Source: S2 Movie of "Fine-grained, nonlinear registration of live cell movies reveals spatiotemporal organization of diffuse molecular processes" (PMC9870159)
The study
The authors develop software that computationally deforms each frame of a 2D live-cell movie towards a reference frame of the same cell, so that signals can be followed over time at given places inside a cell that changes shape.

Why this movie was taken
It is part of the first demonstration of the method. One human U2OS osteosarcoma cell carries endogenously SNAP-tagged Profilin, mNeonGreen-Actin and Halo-CAAX (a membrane marker, used to guide the registration). It was treated with 25 µM blebbistatin, a myosin II inhibitor, shortly before imaging on a spinning disk confocal. Left: original movie. Right: the same cell after remapping; the authors generally use the middle frame as reference. Grey is the cell image; which channel is shown is not stated. Coloured lines are computed cell edge positions: red is the current time point, running to blue for past ones. Acquired at 1 frame per 5 s; it is unclear whether this 60-frame file includes every acquired frame. No clock is printed. Scale bar 10 µm.

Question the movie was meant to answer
How does the position of the cell edge behave over time in the original movie and in the remapped movie?

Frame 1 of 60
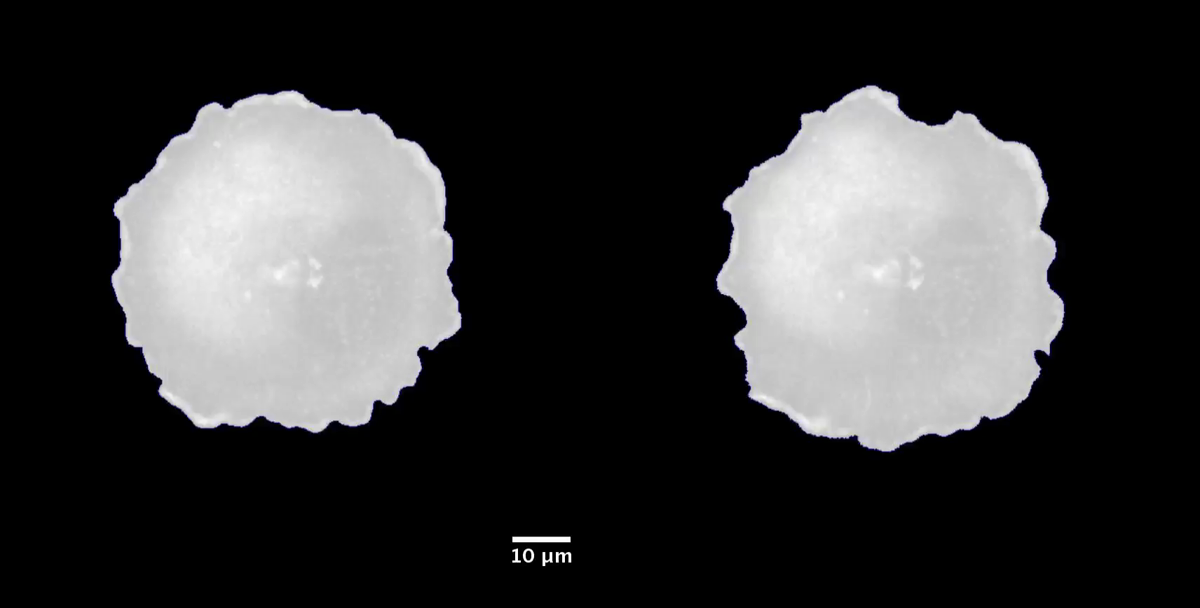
This U2OS cell is spread into an unpolarised disc about 60 µm across, with a scalloped margin built from many small lobes and notches rather than one leading edge. Such edges normally move through a balance: actin filaments polymerise against the plasma membrane and push it outward, profilin delivers actin monomers to growing barbed ends, and retrograde flow, myosin II contraction and membrane tension pull back. Blebbistatin weakens the myosin II part, so polymerisation-driven protrusion probably dominates, although a single frame cannot show which lobes are advancing.

The image is the mNeonGreen-Actin channel, since it matches the actin panels of the companion S1 movie. The brighter arcs along the crest, upper-right and left lobes are therefore actin-rich rims, about 1.5 times brighter than the zone just behind, as expected of lamellipodia or ruffles; the lower-right rim has no such enrichment. The bright puncta near the centre are probably actin clusters, because the membrane marker is not enriched there; fluorescent drug aggregates are another possibility, as blebbistatin precipitates above about 10 µM (PMC4886532).

The experiment asks whether a changing cell can be held in one fixed shape so that signals can be compared at the same cellular place. The remapped copy keeps the interior landmarks but already has a different outline, deeply indented along the upper margin and fuller along the lower and lower-right margin. If the middle frame is the reference, the real cell should retract above and spread below by then.

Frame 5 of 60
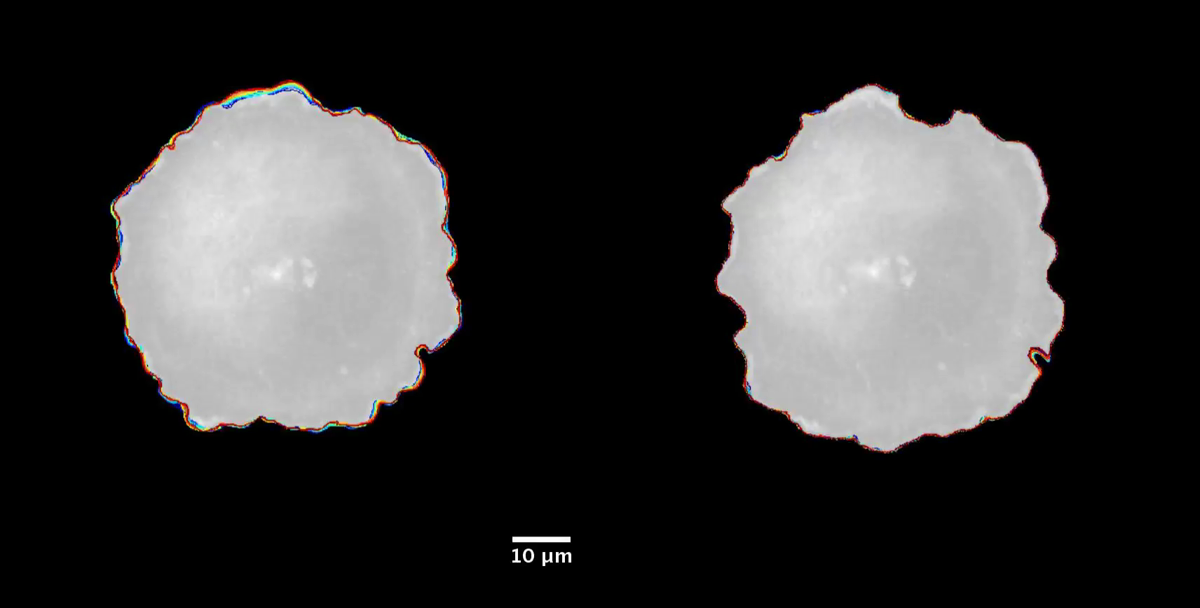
The cell is extending its margin in patches rather than crawling. In about one minute (successive frames here are roughly 15 s apart) the upper crest advances most, by up to 1.7 µm, while the upper-right margin and lobes along the lower right gain less. Other stretches already give way: the shallow concavity beside the crest and part of the lower-left margin withdraw by about 1 µm. Gains still outweigh losses, so the cell spreads slightly. This gradual advance is expected if actin polymerisation pushes the membrane while myosin II is inhibited, though no untreated cell is shown for comparison. The actin-rich rims at the crest and upper right persist; the whole image merely dims in this frame.

The central clusters shift about 1 µm toward the left margin, so the interior is not fixed while the edge remodels.

The remapped cell keeps its outline, with successive edges almost superimposed. The exception is the deep lower-right notch, where they fan apart, probably because such a sharp fold is hard to register. The crest is so far moving away from the reference shape, so the predicted retraction above has yet to appear.

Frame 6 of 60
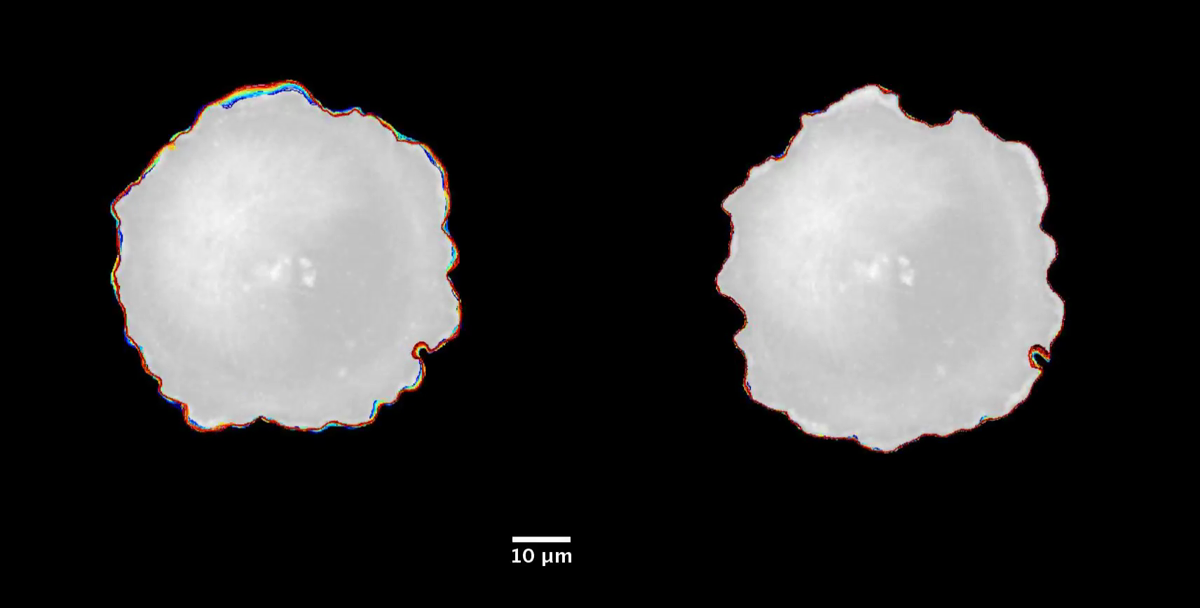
The cell remodels its margin by pairing local advance with local withdrawal, so the rim becomes more uneven without the whole cell moving. Within one step, about 15 s, the upper crest advances up to 0.8 µm, a pace near 3 µm per minute, which is plausible for polymerisation-driven protrusion. Its right shoulder slips back by a similar amount, and the lower-left stretch that had just withdrawn pushes out again in places. Small lobes therefore fluctuate in and out on a scale of seconds.

The lower-right notch digs further inward, with its current edge lying cellward of past ones. The notch therefore deepens partly because its base retreats, not only because its flanks have grown. Retrograde actin flow, membrane tension or residual myosin II activity could pull it in where polymerisation is weak; the frames cannot separate these. A tiny indentation at the upper left has closed, probably filled by protruding membrane, although one step could also reflect edge detection.

The remapped margin stays fixed except at the notch, where the deepening still shows, so registration has not fully absorbed this sharp fold.

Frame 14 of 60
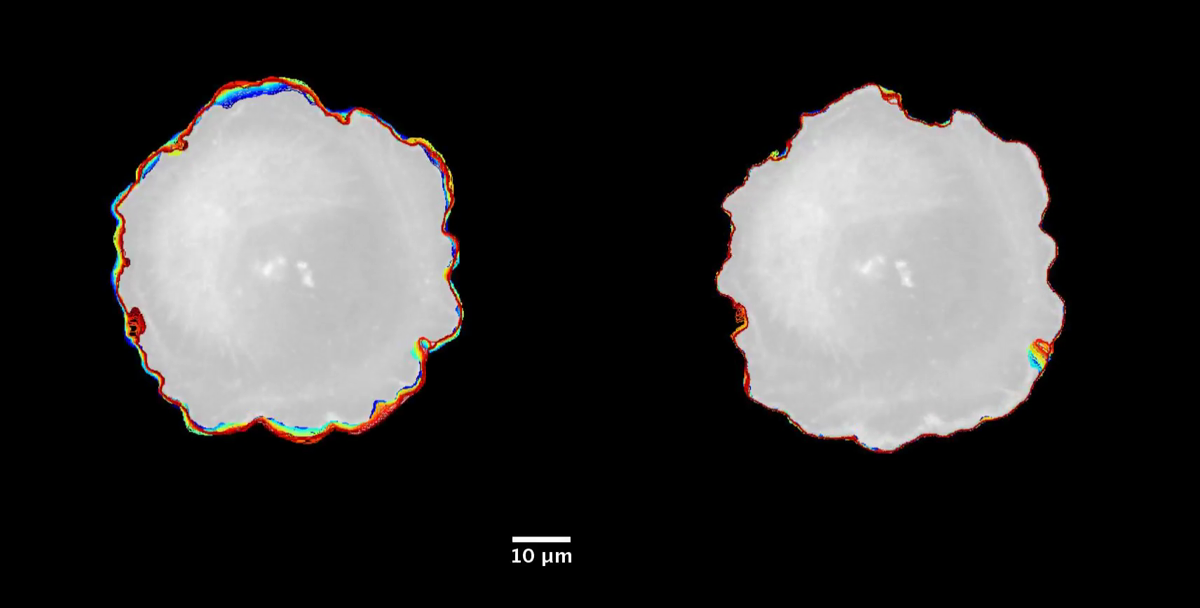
The cell shifts its strongest outgrowth to the lower margin over about 2 min while its left margin withdraws. The bottom lobe advances first, by roughly 1–1.5 µm, then the lobe to its lower right surges and fills the step between them. The actin-rich rim moves with this activity: it builds along the bottom and lower-right margin, is already gone on the left and begins to fade at the crest. Actin assembly thus appears to switch on lobe by lobe where the edge advances, which supports the predicted spreading below. The upper crest has stalled, and its right shoulder has begun to slip back.

The lower-right notch first deepens a little more, then closes within about a minute as cytoplasm with a bright actin edge advances from its lower flank. Another notch opens at the upper left and remains, and a ragged pocket opens at the lower left, perhaps where a thin lamella tears, folds or dims below edge detection.

The central clusters have moved close to 2 µm toward the left since the start, and do so equally in the remapped cell. The remapped outline stays fixed against the broad edge movements, but fails locally at the notches and pocket, where folds abruptly open or close.

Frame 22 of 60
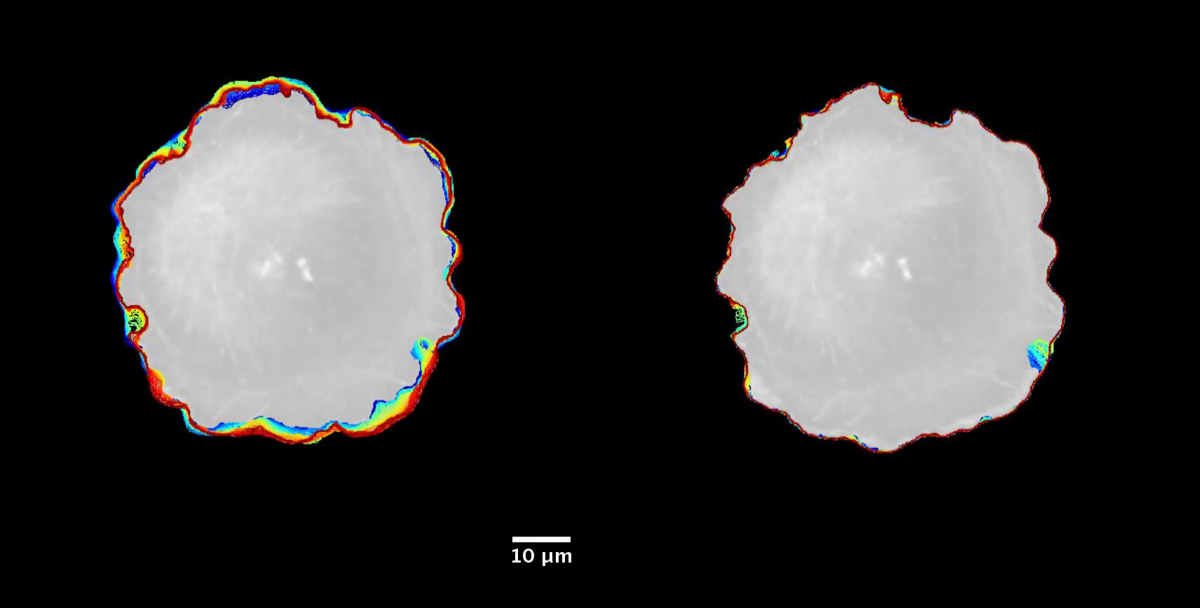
The cell is now redistributing its spread area: the lower margin keeps gaining ground while the upper side gives it up. The lower-right lobe advances roughly another 1–2 µm and swallows most of the notch beside it. A lower-left hollow also fills, and the step left of the bottom lobe smooths out, whereas that lobe's tip has stalled. The upper crest moves from stalling to retraction, and the upper-left margin withdraws further. This supports the retraction above that I predicted from the reference outline.

The crest's rim has lost its actin enrichment, while the lower-right rim is now about 1.5 times brighter than the zone behind it. Withdrawal therefore goes with weaker actin assembly at the edge, although this does not show which comes first. Retrograde flow or membrane tension could then pull the lobe back; residual myosin II remains possible. Competition for membrane or actin monomers might link the two sides, but that is a guess. Behind the lower margin a faint actin band parallel to the edge appears, resembling a transverse arc.

At the lower-left pocket, the current edge follows the inner side, as if the thin outer rim was lost or became undetectable. The remapped edge now holds steady at the lower-right notch, probably because the real fold has filled, while small mismatches persist at the upper indentations.

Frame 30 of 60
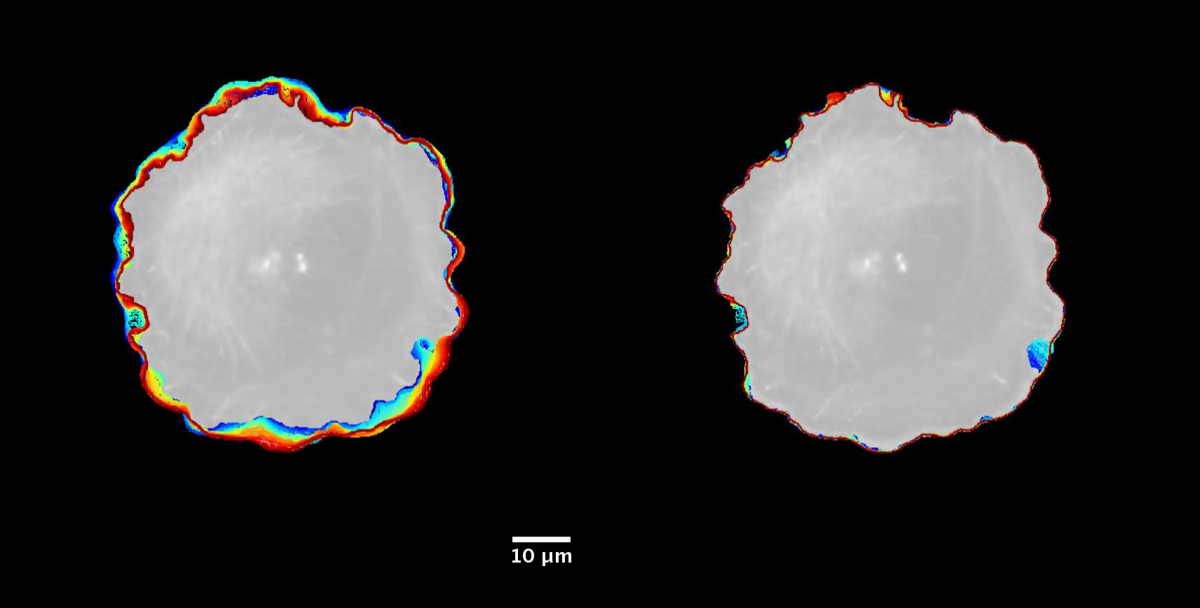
The cell continues to move its spread area from the upper side to the lower margin, where protrusion passes to new sites. The bottom lobe, which I had called stalled, resumes growth behind a bright actin rim and gains about 1.5–2.5 µm in 2 min, while the lower-right advance shifts toward the old notch, now filled. This suggests that polymerisation pauses and restarts locally. Small lobes on the right margin also edge outward. The upper crest withdraws unevenly, up to 3 µm on its right flank, and clefts open between thin actin-containing spikes that stay behind. They resemble retraction fibres, probably still held by adhesions while the membrane between them gives way. The left margin retracts too.

A curved actin bundle separates from the band inside the right margin and lies nearer the nucleus. Transverse arcs move inward like this in other U2OS cells and contain myosin II (PMC6281606), so some contractility may survive the drug.

One central cluster changes from a rod into compact spots. The real outline now closely matches the remapped one, confirming both earlier predictions and supporting this middle frame as the reference. The remapped edge stays fixed even along the strongly advancing lower margin; fresh mismatches lie mainly at the upper clefts, where the real edge was still folding as it approached the reference shape.

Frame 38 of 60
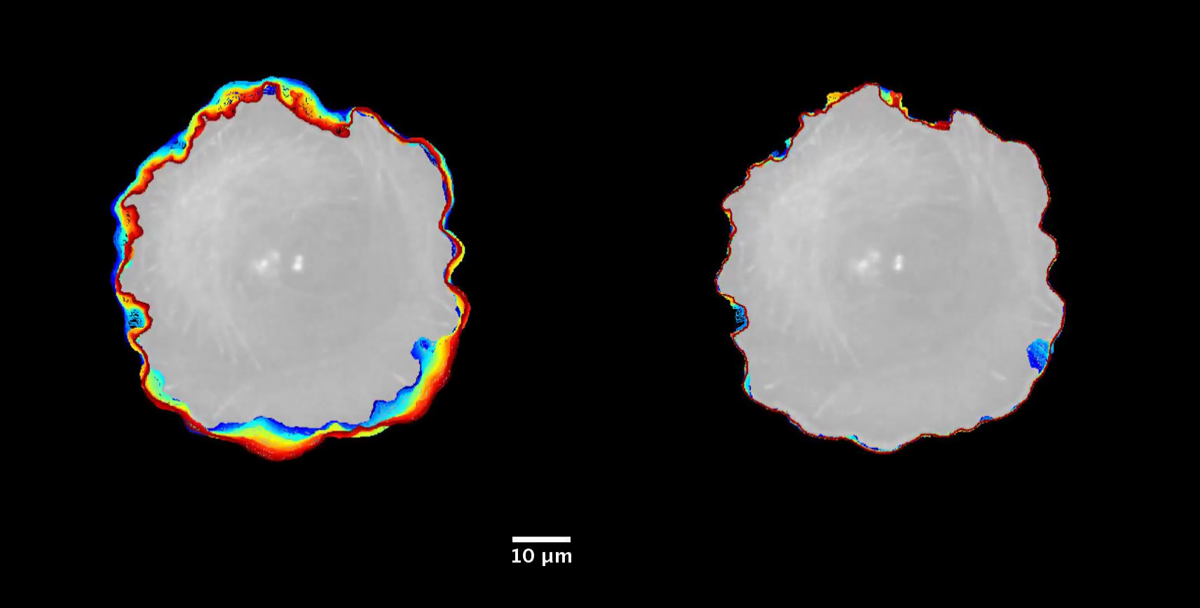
The cell keeps trading area between its two sides, and the upper edge now gives way between fixed points. Both flanks of the crest withdraw while its apex holds, leaving a point. On the right flank, the projections between the earlier clefts collapse into one smoother slope, so whatever held them, perhaps adhesions, has probably let go. A slit then opens inward at the foot of that slope, where retreating membrane may be folding or thinning. The left margin also retreats.

Below, the bottom lobe gains another 1–1.5 µm and the lower-right margin advances steadily, but the stretch between them slips back. The mid-right lobe that was edging outward also reverses, while the one below it still grows. Neighbouring stretches thus behave independently, suggesting local control of polymerisation.

The remapped edge stays fixed even though the real cell is now moving away from the reference shape, failing visibly only at the new upper slit.

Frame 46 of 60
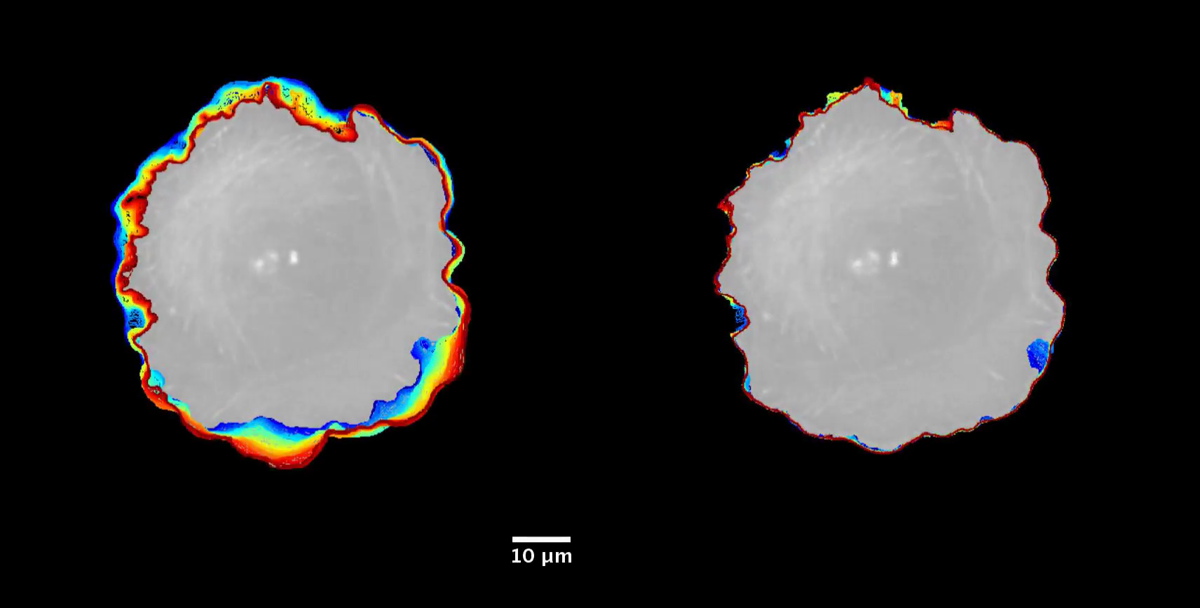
The cell keeps pushing out below, while the points that held its upper and left margins now give way. The lobe at the upper-left corner pulls in first, by over 3 µm, leaving a narrow gap between past and current edges. A left-margin projection further down follows, and late in the interval the crest's apex, which held before, narrows to a thin actin-containing spike. Detaching adhesions would explain this stepwise release, with tension, retrograde flow or residual myosin II drawing the membrane in, but adhesions are not shown.

Below, the bottom lobe gains another 1.5 µm or so and its right flank steepens. Protrusion at the lower right speeds up along its side, near the old notch, by up to 2 µm in 2 min, while the underside of the same lobe stops or slips back. The actin enrichment at these protruding rims is weaker than before, so assembly there may be starting to slow.

The central clusters drift about 1 µm up and to the left, away from the growing margin, making roughly 4 µm since the start. The drift persists almost in full in the remapped cell, so aligning the outline does not pin these structures.

The remapped edge otherwise stays fixed, with new mismatches at the apex and collapsing left projections, where the real shape has departed abruptly from the reference.

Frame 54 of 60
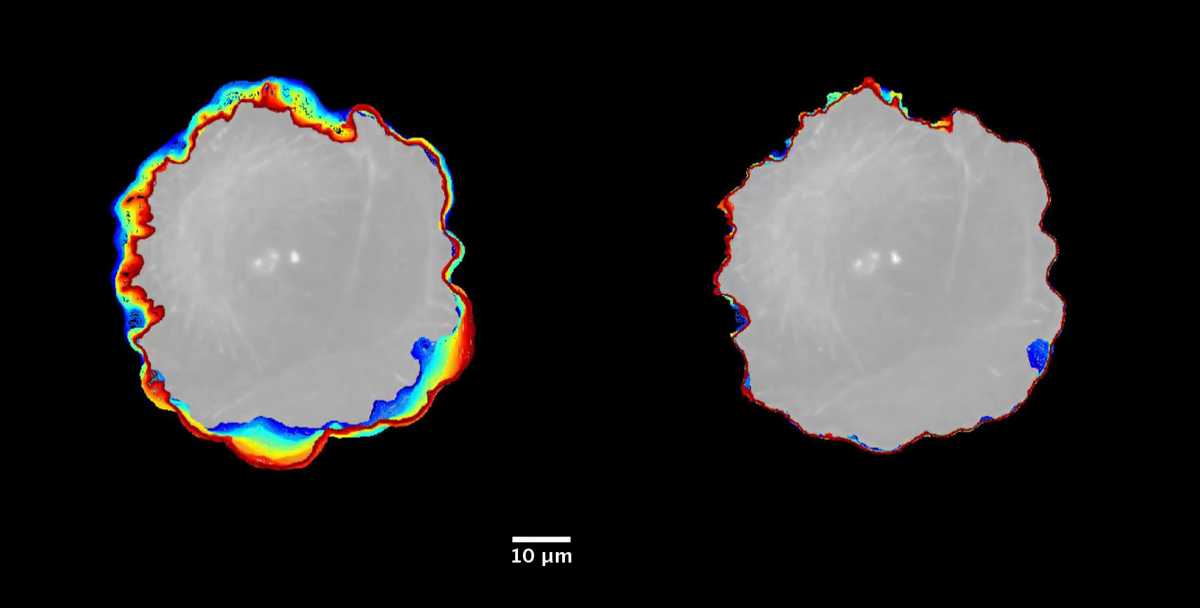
The cell continues to give up its upper crest while outgrowth below becomes more selective. The narrow spike left at the crest's apex is gone, so the edge there now sits about 3 µm inside its earlier position, and the left margin pulls in by roughly another 1–2 µm. This fits the release of anchored points. The tip of the bottom lobe has almost stopped and is blunt, although its left flank still widens by 1–1.5 µm; the side of the lower-right lobe gains about 1 µm. The actin enrichment at both rims has largely gone, consistent with weakening assembly.

A long, straight fibre becomes distinct right of the central clusters. It is an actin bundle: curved bundles inside the right margin swing inward, merge toward the upper-right shoulder and straighten within about a minute. Its movement argues against a focus change alone, and the clusters stay equally sharp. Straightening suggests tension, and transverse arcs can give rise to ventral stress fibres in U2OS cells (PMC6281606), so residual myosin II contraction is plausible but not shown. Fibres on the left also stand out more as the central haze thins, where cell flattening or a slow focus change may contribute.

The clusters' earlier drift has not continued. The remapped edge stays fixed apart from the old apex and left-margin mismatches.

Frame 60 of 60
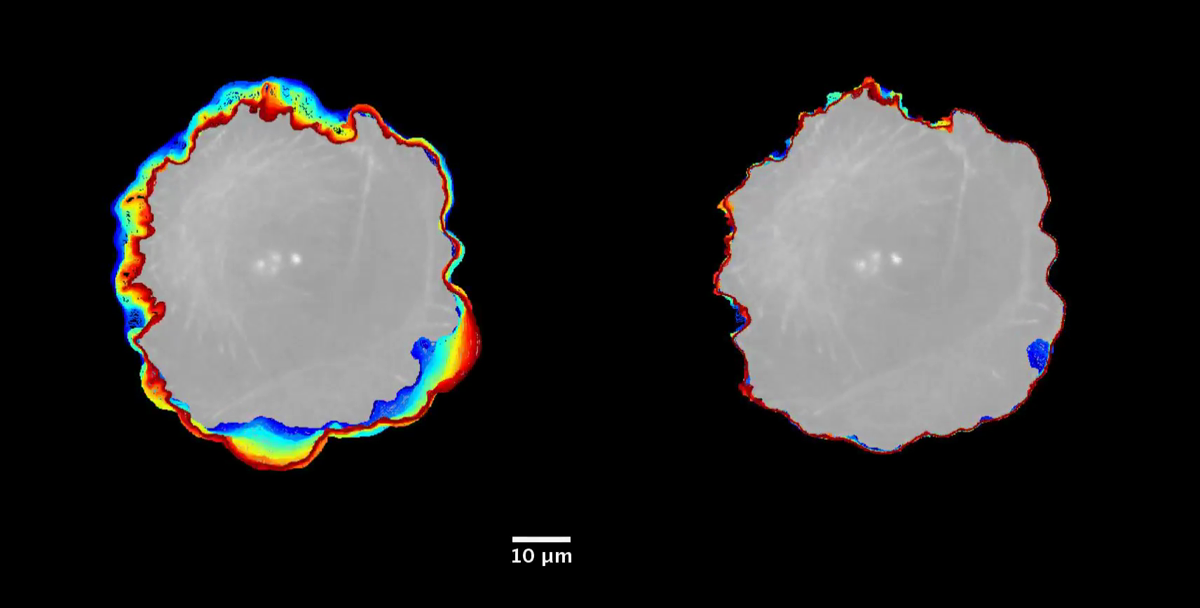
The cell ends the movie still withdrawing above and protruding almost only at the side of its lower-right lobe, which gains about another 1–1.5 µm while the bottom lobe stalls or slips back slightly. Polymerisation therefore probably still outruns retrograde flow at that one site. The crest's edge cuts roughly 1–2.5 µm further inward in jagged steps, leaving short spikes, and the lower-left margin also pulls in slightly. Uneven adhesion release would explain the jaggedness, but adhesions are not shown.

The long fibre persists nearly in place, and a fainter one parallel to the right margin becomes clearer. As actin bundles, they show that ordered fibres exist despite blebbistatin. The drug may also be losing effect: blue light of the kind used to excite green fluorophores degrades it (PMC4886532), though its activity was not measured here.

The real margin has shifted by several micrometres in opposite directions over the movie, yet the remapped edge stays almost fixed. Its failures remain local, with a fresh one at the apex and a small one at the lower left, where the margin changes abruptly; broad, smooth protrusion is absorbed.

